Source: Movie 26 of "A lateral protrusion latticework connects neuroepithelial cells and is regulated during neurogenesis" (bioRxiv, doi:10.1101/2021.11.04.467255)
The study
The authors label scattered cells in the chick embryonic spinal cord by electroporation, film the apical ends of the cells (apical endfeet) live in explants, and test how the cytoskeleton and the actin regulator WAVE1 affect their shape and membrane protrusions.

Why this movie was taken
It is the full-length WAVE1 condition, paired with another movie of cells expressing a truncated WAVE1. Neural tubes were electroporated at stage HH10-12 and explants filmed at about HH17-18, viewed en face from the apical surface. Cells mis-express human full-length WAVE1-eGFP and the plasma membrane marker pm-mKate2. Only some cells are labelled, so dark areas can contain unlabelled cells. One greyscale panel is shown; it is probably the membrane marker, but the frames do not say so. Frames are maximum intensity projections of deconvolved image stacks, 1 min apart, with a printed clock from 0 to 60 min. No scale bar is visible.

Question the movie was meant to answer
What do the outlines and any membrane protrusions of the apical endfeet look like over one hour in cells expressing full-length WAVE1?

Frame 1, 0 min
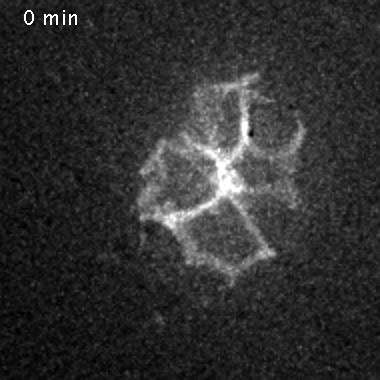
The neural tube wall is a pseudostratified epithelium of progenitors, each reaching the lumen with a small apical endfoot. Adherens junctions backed by actin and myosin join endfeet into a polygonal mosaic, and in this tissue endfeet also send lateral protrusions just beneath those junctions. WAVE proteins, in complexes downstream of Rac, activate Arp2/3 to build branched actin, which in other cells pushes out sheet-like lamellipodia (PMC555569). The experiment asks what endfoot borders and protrusions do with extra full-length WAVE1; without the truncated-WAVE1 movie, its effect cannot be judged here.

At the start, four endfeet form a coherent mosaic, with the left and right ones meeting at a very bright centre, probably a short contact with a vertex at each end. Shared borders are probably brightest because labelled membranes abut or overlap in projection, whereas outer borders, likely facing unlabelled neighbours, are fainter and ragged. Membrane already extends past some borders: the right endfoot's upper corner bears a long curved spike, a short tapered tip continues beyond the upper endfoot's top corner with a fine process just below it, and small spurs leave the lowest endfoot. Diffuse membrane over the upper endfoot and along the left edge could be thin sheets overlapping neighbours, or sloping lateral membrane collapsed by the projection. Only movement will separate active protrusions from fixed borders.

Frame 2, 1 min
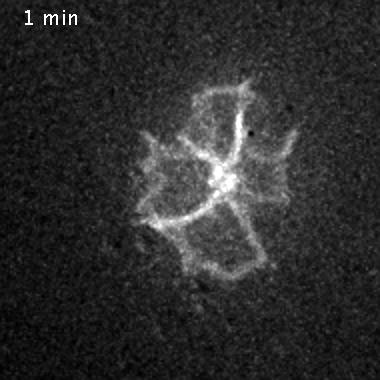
The endfeet keep their junctional framework while their free membrane is remodelled within a minute. The same labelled borders still converge on the bright central contact, so no neighbour exchange is visible. The cluster drifts slightly as a whole, which accounts for part of the border displacement.

The margins change beyond that shift. The left endfoot loses much of the diffuse membrane along its outer edge, which becomes scalloped and indented, against the direction of drift, while a thin spike now projects from its upper corner. The fine process below the top corner and the spur under the lowest endfoot have disappeared, and the upper endfoot shows a cleaner outline with less haze. The right endfoot's corner spike persists but straightens.

This favours thin, short-lived protrusions over fixed lateral membrane for at least some of the ragged signal, although a small focus change could also sharpen or remove faint parts. Such rapid turnover would fit actin assembly and disassembly, probably Arp2/3-driven in the sheets, but actin is not visible here.

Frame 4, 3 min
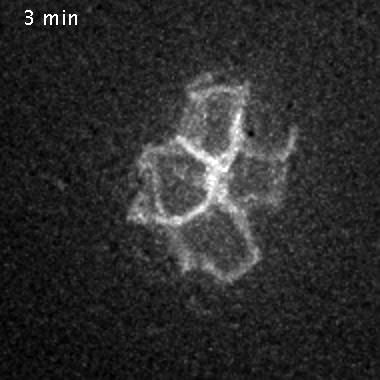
The left endfoot now separates into a junctional outline and thin membrane outside it. An inner line, first hinted at beside a small loop at its lower corner at 2 min, runs down its outer side by 3 min, giving the endfoot a rounder contour. Beyond that line, a triangular flap remains at the lower corner and a smaller one at the upper corner, where the earlier spike has withdrawn. The inner line is probably the adherens-junction border, and the flaps probably sheets extending over or beneath unlabelled neighbours, which this projection cannot distinguish.

The upper endfoot extends a new flap past its outer left corner, while spurs seen at 2 min on its right corner and on the lowest endfoot are gone a minute later. The right endfoot's corner spike, by contrast, persists throughout. Protrusions thus form at corners but differ in lifetime, some lasting less than two minutes.

The left-right contact resolves better into a line with a vertex at each end. Its length hardly changes, and no neighbour exchange is established.

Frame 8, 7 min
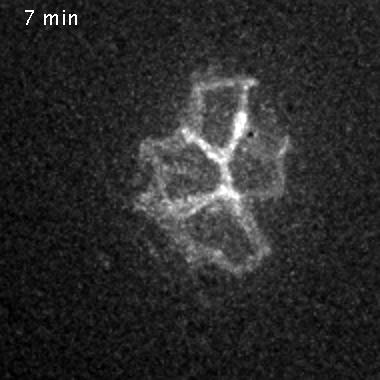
The endfeet change the shape of their shared junctions while keeping their neighbours. The left-right contact thins to a clear line between two separate vertices; it lengthens at most slightly, so its sharper appearance is mainly better resolution. The lower border of the left endfoot, bowed outward at 3 min, straightens by 5-6 min and makes the endfoot more angular. That could reflect higher tension along this junction or altered push from its neighbours; myosin is not visible.

Free membrane keeps turning over at different rates. The lowest endfoot's lower-left spur withdraws after 4 min, whereas the upper endfoot's right-corner spike, clear at 5 min, lasts to 7 min. The left endfoot's lower flap changes shape but persists, so some sheets outlast the spikes. Faint membrane gradually fills the notch between the upper and right endfeet, probably a thin sheet overlapping an unlabelled neighbour. The bright segment beside it may be stacked membrane, not necessarily a stronger junction.

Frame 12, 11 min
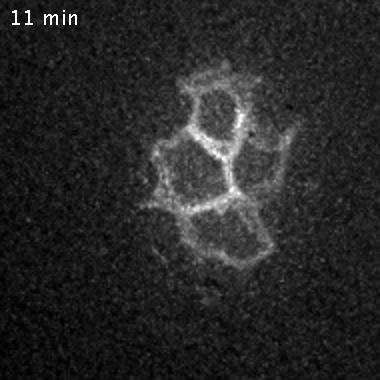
The endfeet now appear to extend membrane into one another's outlines as well as outward. The bright segment of the upper endfoot's border, alongside the notch above the right endfoot, swells at 8 min, spreads as a lobed patch into the upper endfoot's outline by 9 min, joins a crescent along its lower border at 10 min, then shrinks to a thin border with residual haze by 11 min. This supports overlapping membrane rather than a stronger junction. A neighbour's sheet may have advanced into the upper endfoot's area and partly withdrawn, or the upper endfoot's own membrane may have folded; both carry the same label, and the projection cannot tell over from beneath.

The upper endfoot's inner contour becomes smaller and rounder while a ragged flap broadens beyond its top edge, so its junctional outline may be contracting as its free membrane spreads. The left endfoot's lower flap narrows to a thin process by 9 min, which persists, as does the right endfoot's corner spike. The left-right contact also persists, so neighbours stay unchanged despite this remodelling.

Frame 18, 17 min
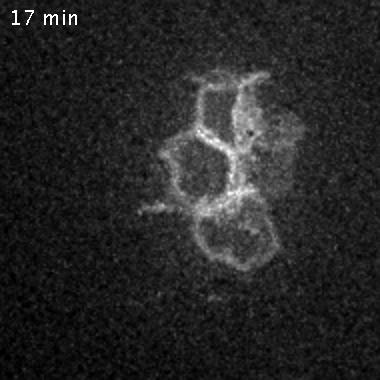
The right endfoot becomes covered by, underlain by, or filled with diffuse membrane. Its dark centre and crisp outer border blur by 13 min, and at 17 min it is a hazy, roughly rounded area with no clear junctional outline. Broad sheets or ruffles above or below its apical face are likely, but constriction that brings sloping lateral membrane into the projection, or local tilt, would look similar. The other endfeet keep sharp inner contours, so whole-field defocus is unlikely.

A dense membrane band also grows from the upper endfoot's border, mainly outward into the notch above the right endfoot. The bright inner edge of this band stays close to the earlier border, so the upper endfoot narrows only slightly and becomes angular; its sheet probably spreads alongside rather than hiding its junction. The left-right contact broadens and splits into paired lines, consistent with overlapping membranes rather than neighbour exchange.

The upper endfoot's thin corner process, long at 13 min, shortens and is gone by 16 min, whereas the left endfoot's lower process persists throughout: protrusion lifetimes differ even within this cluster.

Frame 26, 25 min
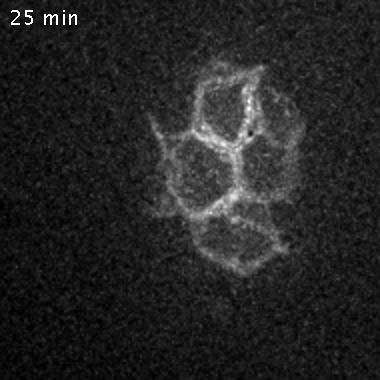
The right endfoot recovers a clear outline, and the membrane around it proves to be a reversible overlap on a stable junctional mosaic. Its rim already returns by 18-19 min, hazes at 20-22 min, and encloses a darker centre by 24-25 min. A retracting sheet or ruffle explains this better than lasting constriction, though brief tilt remains possible.

The dense band beside the upper endfoot lasts until 24 min, then collapses to a border within one to two minutes. The endfoot narrows further, by about a fifth from 11 to 22 min, and its bright edge jumps outward at 25 min, leaving it wider than before. Real junctional narrowing and release, or replacement of a sheet's bright edge by the underlying junction, would look alike. Haze that already filled the notch resolves into an arc-edged sheet at 24-25 min.

The left endfoot's upper-corner spike appears at 18 min, is lost by 20 min, and regrows from 22 min, so that corner protrudes repeatedly; its long-lived lower process shortens into a faint flap. The lowest endfoot puts out a spur at its right corner from 19 min. A diagonal line now divides its outline, either its junction beside a sheet or a membrane fold. The left-right contact resolves into one line, about a third longer than at 7 min, with neighbours unchanged.

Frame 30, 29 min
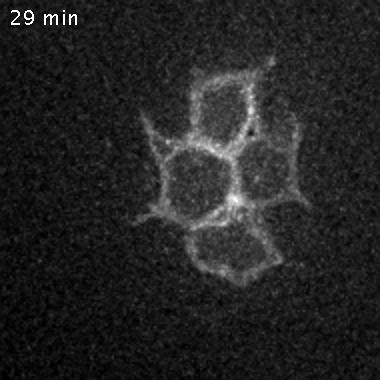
The endfeet shift from broad sheets toward thin corner processes, while their junctional mosaic holds. The lowest endfoot settles an earlier ambiguity: membrane beyond its diagonal line is still present at 26-27 min and largely gone by 28-29 min, leaving that line as its border. The line was therefore probably the junction, and the membrane outside it a sheet that withdrew.

The arc-edged sheet in the notch also shrinks, leaving an upright strand at the right endfoot's upper corner and some haze. The left endfoot's lower flap becomes a narrow process by 28 min, while its upper spike persists and gains a webbed base. By 29 min spikes also project from the right endfoot's lower corner and the upper endfoot's top corner. Corners may favour protrusion, or anchor the last membrane as sheets retract.

The left-lowest contact splits into two lines from 26 min, probably overlapping membrane or slightly offset borders; neighbours remain unchanged.

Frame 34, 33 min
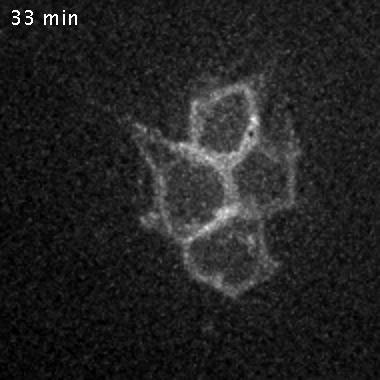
The left endfoot now combines both forms in one protrusion, while most corner spikes elsewhere withdraw, so the shift I described at 29 min was temporary. At its upper corner, the webbed spike sends out a fine, faint extension by 32 min, which persists at 33 min beyond a base that has become a broad triangular flap. The flap's upper edge runs almost straight into the contact with the upper endfoot, while the junctional line beside it fades. The lower process thickens into a short lobe by 31 min. A filopodium growing from a sheet-like base is likely: in this tissue, lateral protrusions are known to carry such filopodia. Branched actin could fill the web and bundled actin the extension.

Elsewhere, membrane retracts. The right endfoot's lower spike is gone by 32 min, and the upper endfoot's corner process shortens, regrows at 31-32 min and is nearly gone by 33 min.

The doubled left-lowest contact widens into a hazy patch over the lowest endfoot at 32 min, then collapses into one straight band within a minute. This favours a brief overlapping sheet over two offset borders. Neighbours remain unchanged.

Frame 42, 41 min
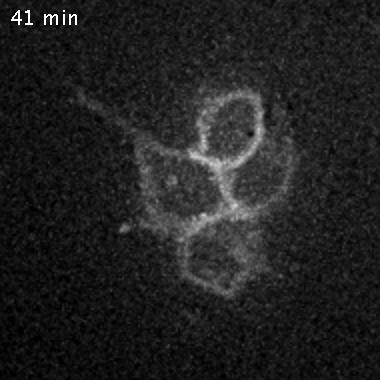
The left endfoot sends out the longest process so far. The faint strand at its upper corner lengthens by 36 min, thickens at 37 min, and by 38 min reaches more than an endfoot's width across unlabelled territory. It is somewhat shorter and blurrier by 41 min. Such reach suggests bundled actin, perhaps with microtubules, rather than branched actin alone. The projection cannot show whether it runs above or below the junctions.

As it grows, the endfoot's rounded inner contour fades by 36 min and its outline squares off toward that corner. Either the junction is drawn outward, or a sheet now hides it. The lower process also remains, with a bright spot near its tip at 41 min.

The left-lowest contact compacts into a hazy, dense patch by 36-40 min, then reappears as a diagonal band at 41 min, favouring reversible overlap over neighbour loss. From 36 min the lowest endfoot again shows a diagonal inner border with dimmer membrane beyond it, probably another sheet on the same side as before. The upper endfoot sheds its top-corner spike and rounds up, while the right endfoot's outline bulges into the notch.

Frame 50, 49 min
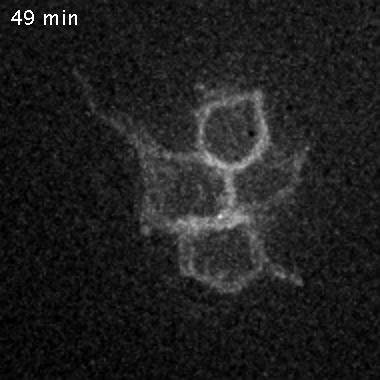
The left endfoot's long process proves dynamic along its whole length rather than a fixed tether. It shortens and thickens by 44 min, regrows to its furthest reach yet at 46 min, draws back at 47 min, and reaches as far again at 48 min as a fine filament from a broad base. By 49 min it is shorter and kinked. Bundled actin cycling between growth and withdrawal above a branched-actin base is likely, and the kink suggests slackening, though neither tension nor actin is visible. A rounded inner contour shows briefly at 48 min, favouring an overlapping sheet over a junction drawn outward, the two options I left open at 41 min. Its lower process withdraws to a bead at the corner.

The lowest endfoot grows a second long process within two minutes: a spur at 44 min, where haze lay earlier, lengthens by 45-46 min and then partly retracts. Long reach is therefore not unique to one cell.

The left-lowest contact swings from diagonal to nearly straight by 44 min and stays a dense band, probably junction rearrangement plus overlapping membrane. Neighbours remain unchanged.

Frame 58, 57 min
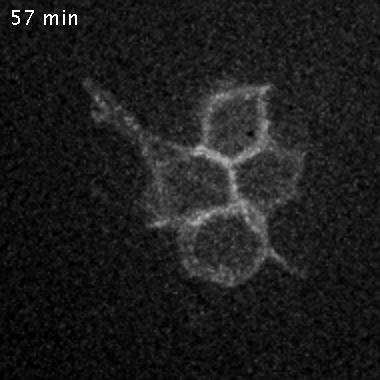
The left endfoot's long process alternates between a broad shaft and a thin strand within minutes. At 50 min a fine filament beyond a thickened, nearly straight shaft gives its furthest reach, about two endfoot widths. At 51 min the shaft is broad and ragged with a side spur; it narrows, with a bend, by 52-53 min, then widens again from 54 min into a stubby, apparently forked extension by 57 min. Branched actin spreading membrane around a bundled core could explain this, as could folding during withdrawal; the returning bend suggests slackening. The lowest endfoot's process also extends again by 54 min, then partly retracts.

The lowest endfoot rounds up as its dense border with the left endfoot clears by 53 min into a narrower arc bowed toward that neighbour. Some overlapping membrane has probably withdrawn, but the curvature also suggests changed tension or pressure. A second line outside its lower-left contour is probably overlapping sheet.

The upper endfoot becomes more angular, its contact with the left endfoot thickening at 54 min, then thinning. Beyond its top edge a flap forms a bright, separate-looking bar at 55-56 min and fades by 57 min, probably the folded rim of a brief sheet. Neighbours remain unchanged.

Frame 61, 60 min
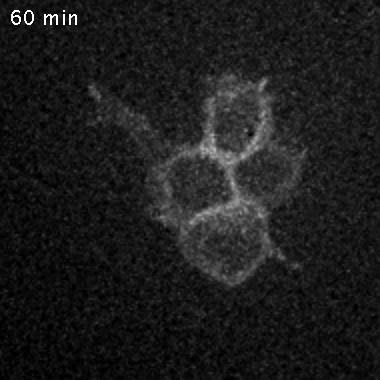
The left endfoot regains a rounded junctional outline as membrane linking it to its long process thins or withdraws. Its inner outer-side line sharpens from 58 min, and by 60 min a curved border closes off the corner from which the process arises. This supports my earlier reading of a sheet hiding the junction, although a junction pulled outward and then relaxing could look similar. The process still reaches far but is diffuse and faint near its base, so it may be flattening or thinning there rather than detaching. The lower spike broadens into a short fringe.

Meanwhile the lowest endfoot fills with haze, blurring its inner ring, and its far border becomes pointed; an overlapping sheet or tilt could explain this. Its side process shortens and looks beaded by 60 min. The upper endfoot still bears ragged membrane beyond its top edge, and its corner spike remains.

Over the hour, these full-length WAVE1 endfeet keep their labelled neighbours while continually interchanging sheets and thin processes; whether WAVE1 drives this needs the paired movie.

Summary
Progenitors in the neural tube wall meet at the lumen through small apical endfeet. Adherens junctions normally hold these in a mosaic, while free membrane extends beyond or beneath them. Four labelled endfeet kept the same labelled neighbours throughout the hour. The left-right contact, short and bright at 0 min, was clearly resolved by 7 min, lengthened by about a third by 25 min and was still present at 60 min.

Around this stable framework, membrane turned over within minutes. Ragged flaps and spikes came and went at 0-7 min. Dense membrane, probably sheets, blurred the right endfoot around 13-17 min and spread outward beside the upper endfoot until 24 min. From 36 min the left endfoot grew a process longer than an endfoot's width, about two widths at 50 min, which repeatedly lengthened, shortened and broadened; the lowest endfoot sent out another from 44 min. By 60 min the left endfoot's rounded contour was separate from its process. Branched and bundled actin probably shape these forms, but neither actin nor junction proteins are visible.

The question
Endfeet expressing full-length WAVE1 have polygonal to rounded outlines that change shape but remain connected. They carry flaps, short corner spikes and occasional long processes. Flaps beyond the left endfoot's inner line are clear at 7 min, a corner spike at 25 min, the long process at 41 min, and two processes with a ragged upper fringe at 60 min.

The movie answers the descriptive question clearly for outlines and larger protrusions, but partly for thin sheets, because projection can mix sheets with sloping lateral membrane and cannot tell over from beneath. It cannot by itself show WAVE1's effect: this is one cluster, and WAVE1-eGFP is not identifiable. The companion movie, presumably truncated WAVE1, shows mostly smooth oval endfeet with a few short tapers, which fits a need for WAVE1 activity in protrusion. Those endfeet are mostly isolated, however, and expression is unknown. Endfeet with only a membrane marker in the same study also bear corner protrusions, so extra WAVE1 need not have created these.

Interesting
1. Corners protrude repeatedly. The left endfoot's upper corner lost its spike by 20 min, regrew it from 22 min, and later bore the long process. Multicellular vertices may localise actin assembly or anchor retracting membrane. Confidence: moderate for recurrence, low for mechanism. Test: label all junctions and image WAVE1, Arp2/3 and actin together, mapping protrusion sites.

2. Processes reach past adjacent cells and interchange with broader membrane, with a fine filament often leading a wide base, as at 48-51 min. In vitro, branched Arp2/3 networks can reorganise into filopodia-like bundles (PMC2538570). Processes could contact distant endfeet or explore the tissue just below the apical surface. Confidence: high for dynamics, low for function. Test: label neighbours in another colour, image actin and microtubules in three dimensions, and inhibit Arp2/3 or formins separately.

3. The upper endfoot narrows by about a fifth from 11 to 22 min, widens abruptly at 25 min, is rounded at 41 min and more angular by 57 min. Junctional tension or apical pressure may fluctuate, although overlapping sheets could alter its apparent outline. Confidence: moderate for shape, low for cause. Test: combine ZO-1 and myosin reporters with junctional laser ablation.

